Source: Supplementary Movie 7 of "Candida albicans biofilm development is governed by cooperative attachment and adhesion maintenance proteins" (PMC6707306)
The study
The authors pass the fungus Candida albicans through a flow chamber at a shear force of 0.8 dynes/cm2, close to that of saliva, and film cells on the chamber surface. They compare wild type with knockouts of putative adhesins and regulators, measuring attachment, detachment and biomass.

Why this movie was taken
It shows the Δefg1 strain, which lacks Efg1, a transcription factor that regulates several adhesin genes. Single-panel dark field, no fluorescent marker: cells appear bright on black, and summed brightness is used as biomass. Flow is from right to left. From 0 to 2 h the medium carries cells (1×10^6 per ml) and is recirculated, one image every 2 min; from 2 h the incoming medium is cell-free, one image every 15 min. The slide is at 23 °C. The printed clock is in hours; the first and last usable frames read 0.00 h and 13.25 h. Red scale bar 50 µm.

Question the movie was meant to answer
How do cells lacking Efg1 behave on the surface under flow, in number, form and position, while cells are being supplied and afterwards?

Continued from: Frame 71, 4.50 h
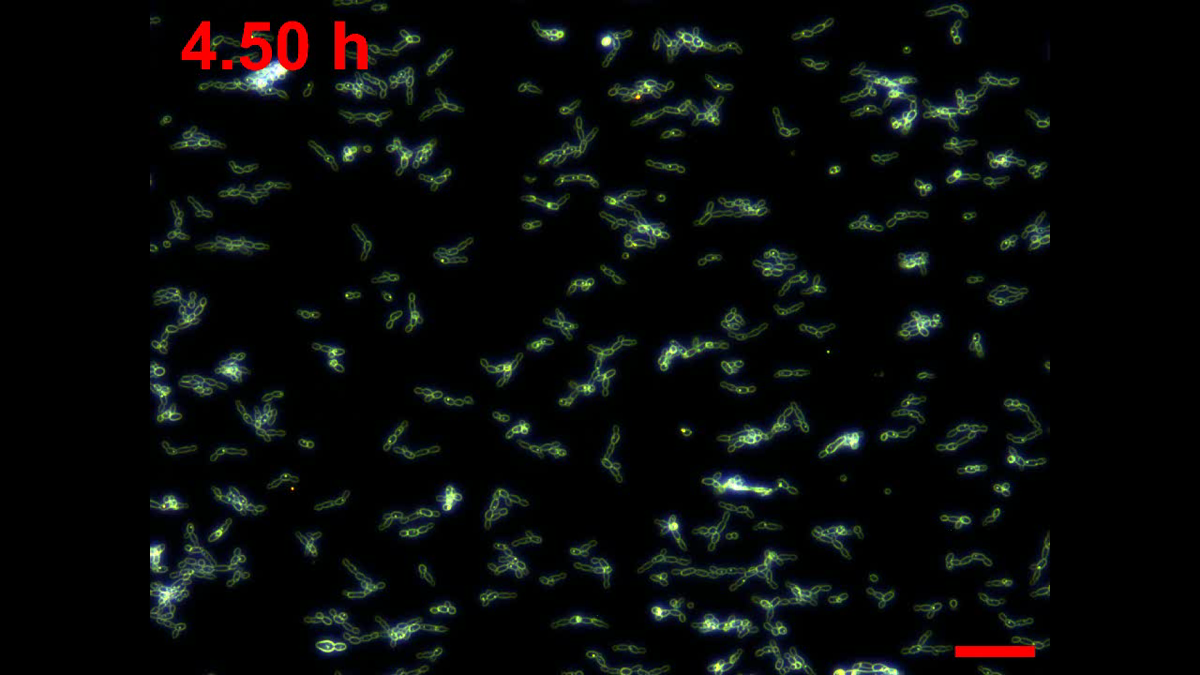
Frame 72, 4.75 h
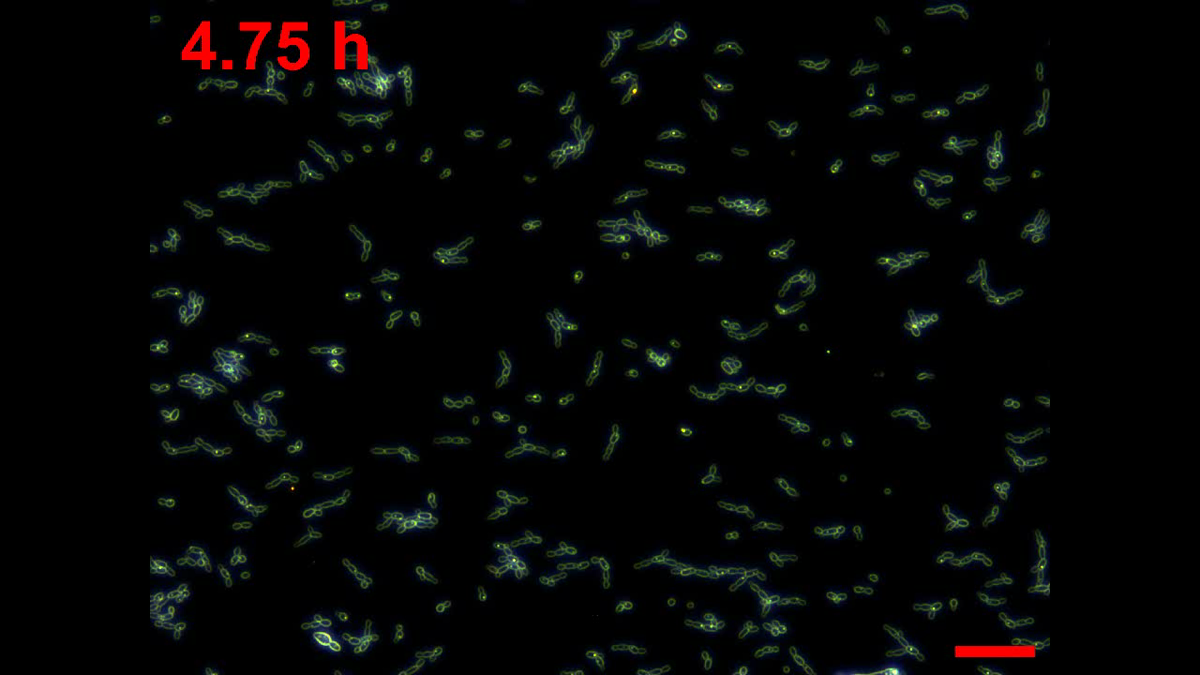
Detachment now far outpaces growth: within one 15-minute interval, cells lacking Efg1 lost many of their larger groups across the whole field, and cover fell by about a quarter. The long aggregate that had held since the supply phase is gone, leaving about three cells near its site, and the bright clumps near the upper edge have largely vanished or shrunk to scattered pairs. More than half the groups kept most of their cells. The smallest fared best: about four in five held, against about half of the larger ones.

Many breaks left a foothold. The branched group at the centre lost its arms but kept a short chain and a pair, so cell–cell links again probably failed while some surface bonds held. About twenty groups now sit where none was before, too suddenly for budding, so some shed fragments probably relodged; a resident chain downstream of the centre also has short chains at both ends.

Budding alone would load anchors gradually, so such widespread loss suggests a shared trigger, perhaps a flow pulse, a bubble or collisions with shed clumps acting on overloaded groups. No clear hypha is visible.

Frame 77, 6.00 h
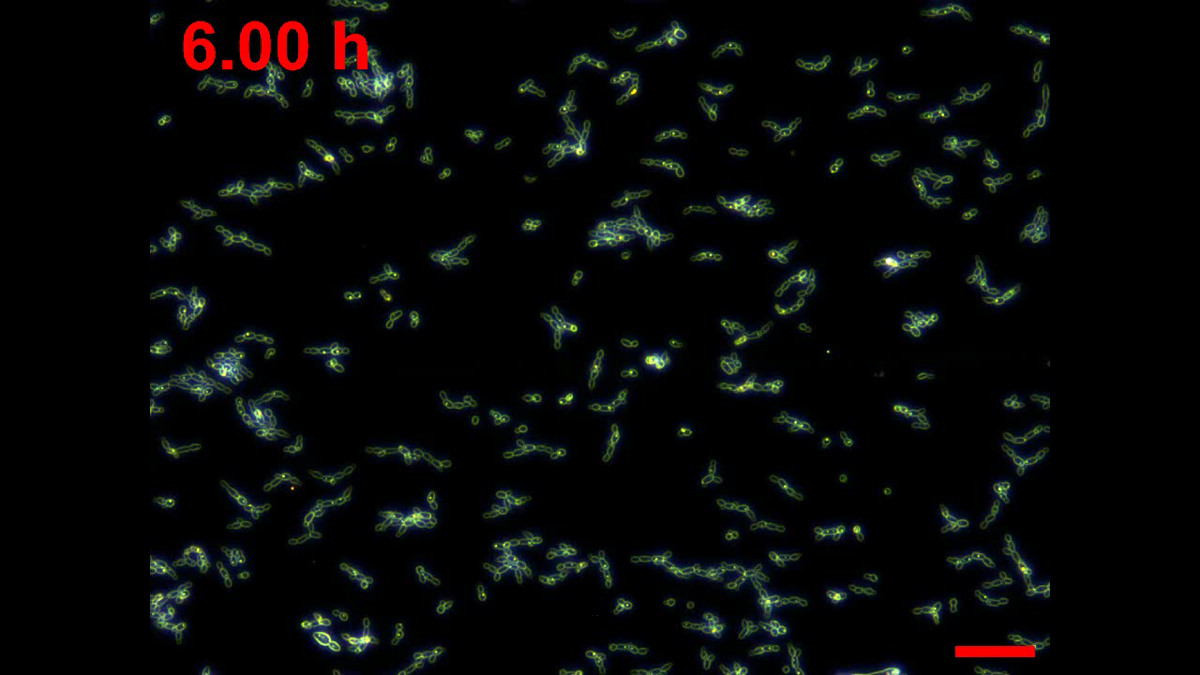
Cells lacking Efg1 are regrowing: cover rises by about an eighth after 4.75 h, mostly in the first 45 minutes, as budding slightly outruns scattered loss. The mass loss before 4.75 h was therefore a discrete episode, not the start of continuous shedding. That fits a transient disturbance, or removal of the most weakly anchored groups. Most survivors kept their places, and some pairs downstream of the upper centre became groups of three or four by budding.

Losses still come abruptly. A bent chain in the downstream half, unchanged at 5.50 h, was gone by 5.75 h, and an upright chain nearer the centre left between 5.25 and 5.50 h. Other chains lost only an end, again implicating cell–cell links.

Fragments also relodge. A four-cell arc broke from a chain upstream and a similar four-cell chain lay about 60 µm downstream, below the centre, by 5.00 h; a cluster joined the downstream side of the central branched group at the same time, too quickly for budding. A few compact groups scatter more light, perhaps from stacked cells. Cells remain yeast or pseudohypha-like, without clear hyphae.

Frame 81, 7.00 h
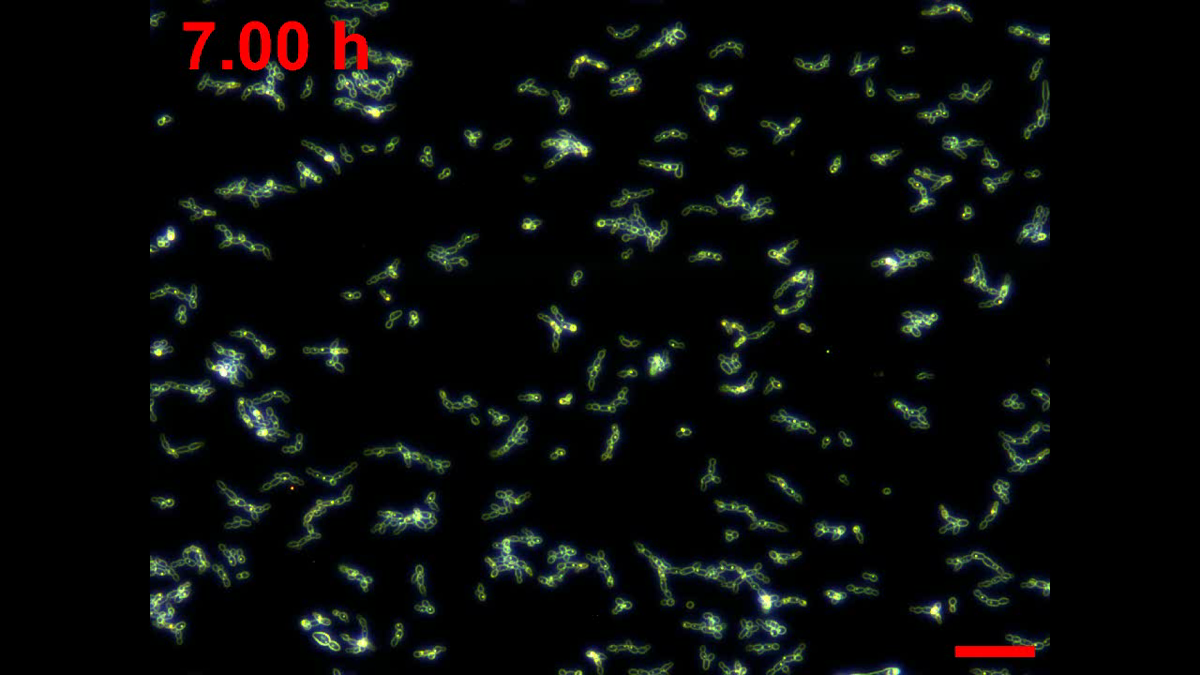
Cells lacking Efg1 are still budding, but larger groups shed cells about as fast, so the population gains little ground. Several breaks came between 6.25 and 6.50 h: the broad mass near the downstream edge thinned to a single row beside a dense clump, and a branched group just above it lost its linking cells. This resembles a weaker version of the loss before 4.75 h, though coincidence is possible. Most pairs and short chains stayed put, suggesting size-dependent drag still sets the limit.

Re-captured cells seem weakly held. The central branched group lost its downstream cluster, probably the fragment that lodged there by 5.00 h, by 6.25 h while its older core remained. A neighbouring group nearer the upper edge folded into a compact bundle by 6.50 h.

Some groups scatter more light, probably because cells stack or grow off the surface, so summed brightness may overstate cell gain. Chains have lengthened modestly, with pinched junctions and no clear hyphae.

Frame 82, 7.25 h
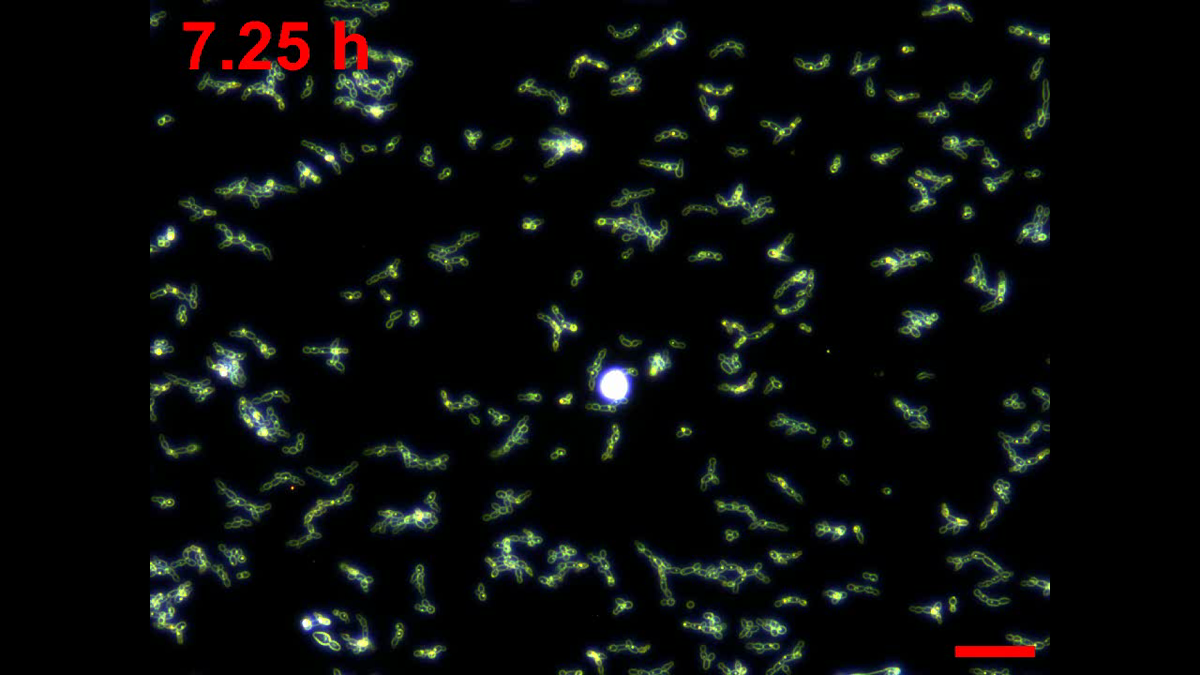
Cells lacking Efg1 mostly kept their places over these 15 minutes, with a few local breaks outweighing any visible budding. The branched network below the centre lost its bright upstream clump and the cells linking it, while its long downstream arms and the separate chain just upstream stayed. Another bright clump, on a chain in the upstream half, also thinned to a plainer chain. Both losses fit the earlier pattern: cells piled on a group probably meet more drag and hang on fewer links than cells touching the surface.

A saturated, smoothly round body about 20 µm wide now sits among small groups at the centre. It is far too large and sudden to be a yeast or new growth, so it is probably a bubble, debris particle or very dense clump, and it would inflate summed brightness. Neighbouring chains remain, although one may be partly hidden or shortened. Near the upper edge, two adjacent groups now appear joined end to end, probably by pivoting or capture. No clear hypha is visible.

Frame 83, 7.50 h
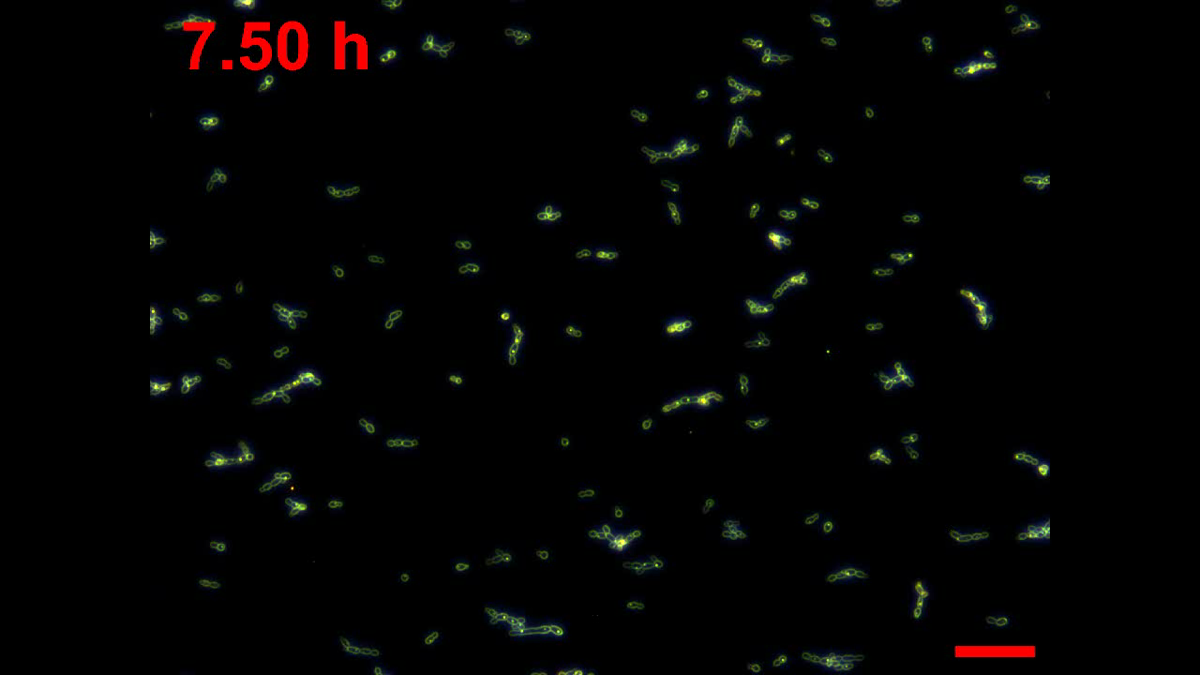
Cells lacking Efg1 have lost most of their biomass from this field within 15 minutes, the largest clearance so far. Cover drops by about two-thirds and the branched networks and dense clumps are gone, including the long-armed network below the centre, leaving about 110 scattered single cells, pairs, short chains and a few modest groups.

The field itself has not moved. A tilted pair in the downstream half and a chain with a bright cap upstream of the centre sit exactly where they did before, unchanged in shape. Such survivors are few, however. Pairs and short chains that had resisted flow for hours left as completely as the large groups, and most cells now present lie where none was before. This is removal and replacement: cells peeled off, and others, probably shed upstream or from this area, settled in their place.

Steady drag would favour small, low groups, so it explains this poorly. The large round body has gone too; it may have been a bubble, and a passing air–liquid interface could peel cells off and redeposit some of them. A flow pulse is also possible. In this event, small size gave no protection, and no hyphae anchor what remains.

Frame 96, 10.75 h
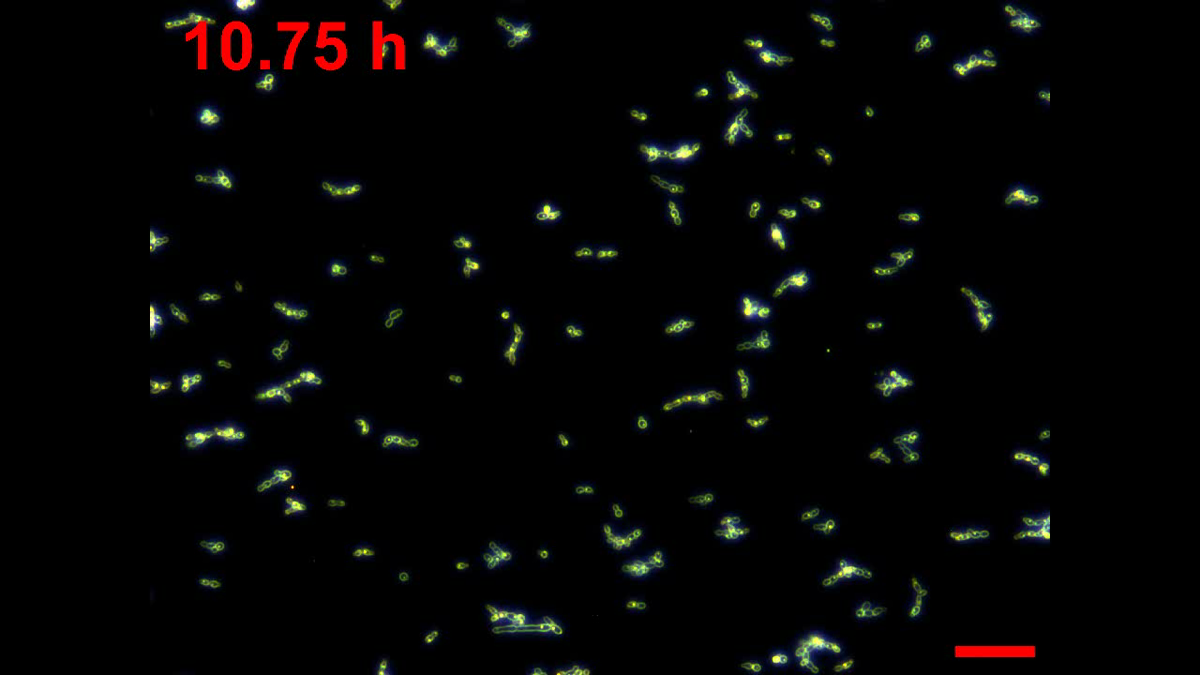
Cells lacking Efg1 have entered a slow, mostly stable phase: over more than three hours most groups kept their places while some budded. The cells that replaced the earlier population by 7.50 h have therefore held firmly, which suggests that redeposited cells can bond securely. A pair below the centre became a branched cluster, yet many pairs gained no lasting daughter, so growth is uneven or daughters are being shed. Outlined cover rose by only about a tenth while summed brightness rose by roughly two-thirds, so brightness overstates growth, probably because cells stack or scatter more light.

Turnover continues locally. A large arched cluster lodged at the lower edge by 9.75 h, too abruptly for budding, after the row there had largely gone. One branched group in the downstream half swung along the flow by 9.00 h but stayed anchored, and another later lost its side arms.

Near the lower edge, a long, nearly parallel-sided cell already present at 7.50 h has lengthened downstream by roughly 10 µm, about 3 µm per hour. It joins its mother through a pinched neck, so it is better read as an elongated pseudohypha than a true hypha. Strong elongation is therefore rare here, and this example gives no clear sign of hyphal growth.

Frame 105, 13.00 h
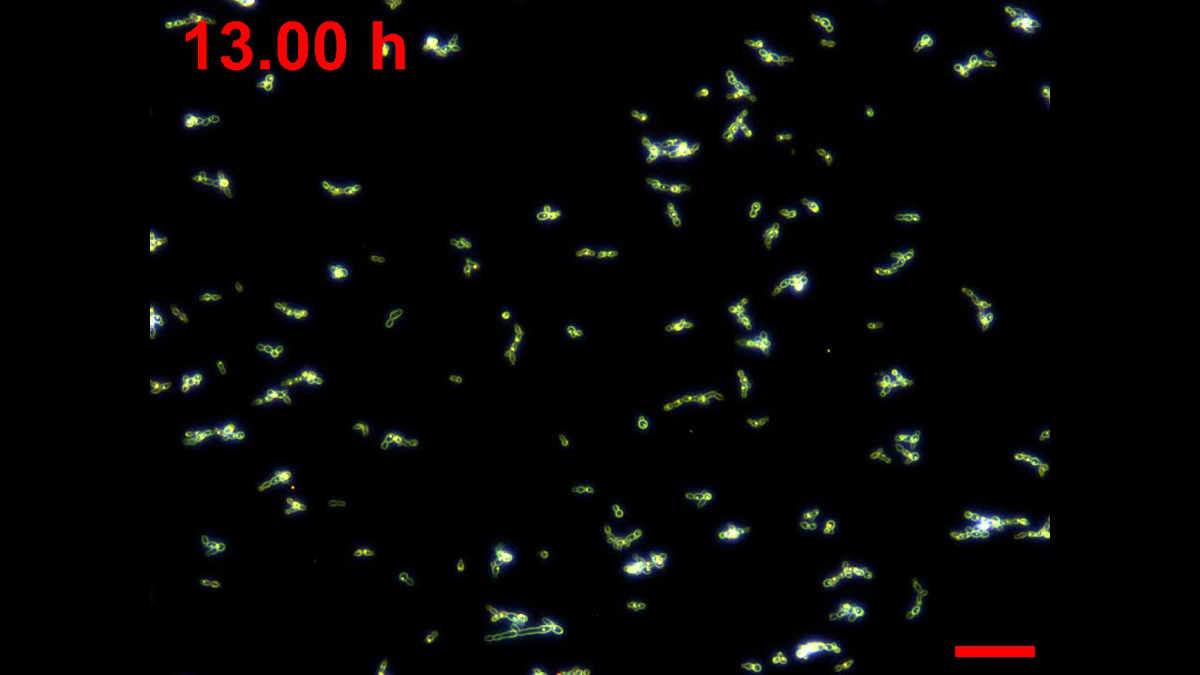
Cells lacking Efg1 remain in a slow balance: most groups have held their places for over two hours, while budding, local loss and capture remodel a minority. Budding enlarged a small group in the lower upstream part of the field, yet many pairs look unchanged, so growth is uneven or daughters are still being lost.

Larger changes were abrupt. A branched cluster near the upper edge, already altered by 12.00 h, was gone by 12.25 h, when a compact clump upstream of the centre had also thinned to a branched chain. By 12.50 h a mass about 50 µm long had lodged against a resident chain near the upstream edge, far too fast for division and probably shed from upstream. The arched cluster at the lower edge folded into a compact bundle by 12.00 h, as if drag had pressed its arms together.

The elongated cell gained only about 5 µm and tilted slightly. It is now divided by a second pinched junction, with a side bud close to it, which supports pseudohyphal growth rather than a true hypha. Cells remain scattered yeast-form or pseudohypha-like groups rather than a knitted biofilm.

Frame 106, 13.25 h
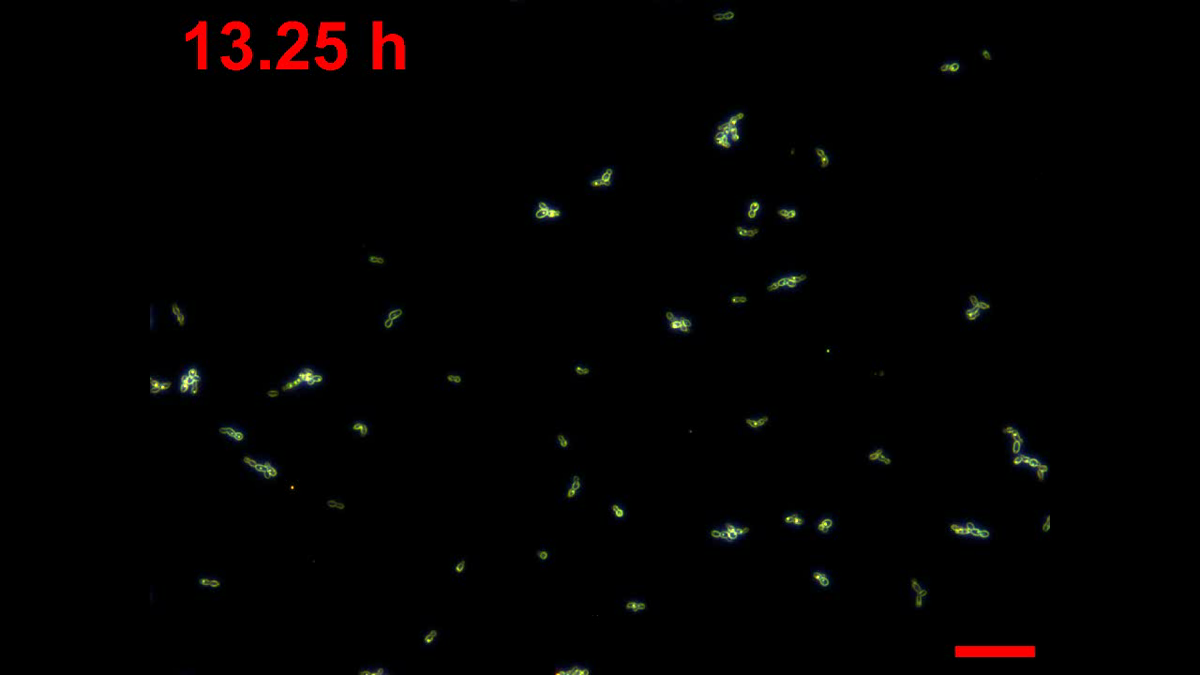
Cells lacking Efg1 have undergone another abrupt clearance. Within 15 minutes roughly two-thirds of the groups left, cover fell by about two-thirds, and only about fifty groups remain. The field has not shifted: tiny fixed specks and about thirty groups, such as pairs in the downstream half, remain in place, so the detachment is real.

Several groups left footholds: the mass lodged near the upstream edge shrank to a single row, and a clump-bearing group upstream of the centre kept only its low chain. This supports weak links above firmer surface bonds. Size mattered this time, since about a third of the small groups held but none of the few largest stayed mostly intact. Yet most pairs and short chains also left, so size is not the only limit. The elongated pseudohypha-like cell and its companion cluster are gone too, so an elongated shape alone did not secure them.

A few arrivals, including cells extending a resident chain near the upstream edge, are probably redeposited fragments. A flow pulse or bubble is a plausible trigger. The slow balance at 13.00 h was therefore fragile: hours of budding left no lasting cover.

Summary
*Candida* cells lacking Efg1 colonise by capture, grow by budding and lose cover as drag or a disturbance outpulls their bonds. During supply, attached bodies rose from about 20 at 0.00 h to over a hundred by 0.50 h and about 210 by 1.97 h, faster than division allows. Another 45–50 bodies or enlarged groups arrived around the 2.00 h switch. Budding then built joined yeast or pseudohypha-like chains, and cover grew by about half by 4.50 h, with much bare surface remaining. Larger groups shed pieces, and fragments sometimes lodged downstream.

Loss was also episodic: abrupt clearances came at 4.75, 7.50 and 13.25 h. Between them cover first regrew a little, then stalled. The 7.50 h clearance is real, because a few groups kept exactly the same place and shape through it. Most cells seen at 7.50 h lie on previously bare sites, so they were probably redeposited, yet most held for hours. By 13.25 h only about fifty scattered small groups remained. Later frames, outside these notes, show further drops, to about ten bodies by 17.75 h.

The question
Cells lacking Efg1 attach readily while supplied, and most stay in place (0.00–2.00 h). Afterwards they bud, but cover is lost in steps, leaving sparse groups (4.50, 4.75, 7.50 and 13.25 h). They stay yeast-form or pseudohypha-like. Positions are mostly fixed between clearances, though some groups slide, pivot or re-lodge.

The movie answers the question clearly for number and form, and partly for position, because 15-minute gaps hide how cells left. The paper's wild-type movie helps with cause. Wild type held fewer bodies at 1.97 h (about 60), so losing Efg1 did not prevent capture. It also lost and replaced cells in abrupt steps, as at 2.75, 4.25 and 6.50 h, but later built compact yeast colonies and far more cover by 17.75 h. The clearest difference is therefore failure to keep and rebuild cover. Wild type also stays mainly yeast-form here, as reported for room-temperature flow [PMC5715965], so the lack of hyphae says little about Efg1. These are single fields.

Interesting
1. Clearances struck much of the field within 15 minutes. The large round body at 7.25 h, gone by 7.50 h, hints at a bubble, though flow pulses or collisions could also act. Wild type suffers steps too, so a shared disturbance of the flow rig is plausible, with the mutant less able to recover. I am confident of the losses, unsure of the cause. Test: log pressure, add a bubble trap and image every few seconds.

2. Groups often broke but left footholds, as after 4.50 h and again at 13.25 h. Bonds between cells may be weaker than those to the surface, so growth in chains loads its own weak links. Yet at 7.50 h small groups left as readily as large ones. In other work, washing removed nearly all *efg1* cells from glass, and forced *ALS3* expression kept more in place [PMC10343153]. I am moderately sure. Test: step the shear and score breaks at cell junctions against surface release, with and without restored adhesins.

3. One elongated cell near the lower edge lengthened by roughly 10 µm between 7.50 and 10.75 h. Its pinched neck, later second constriction and side bud suggest a pseudohypha. *efg1* mutants do filament when embedded at about 24 °C [PMC4454550], but this cell was not embedded, so the link is weak. Test: stain septa and nuclei, and count such cells across replicates beside wild type.

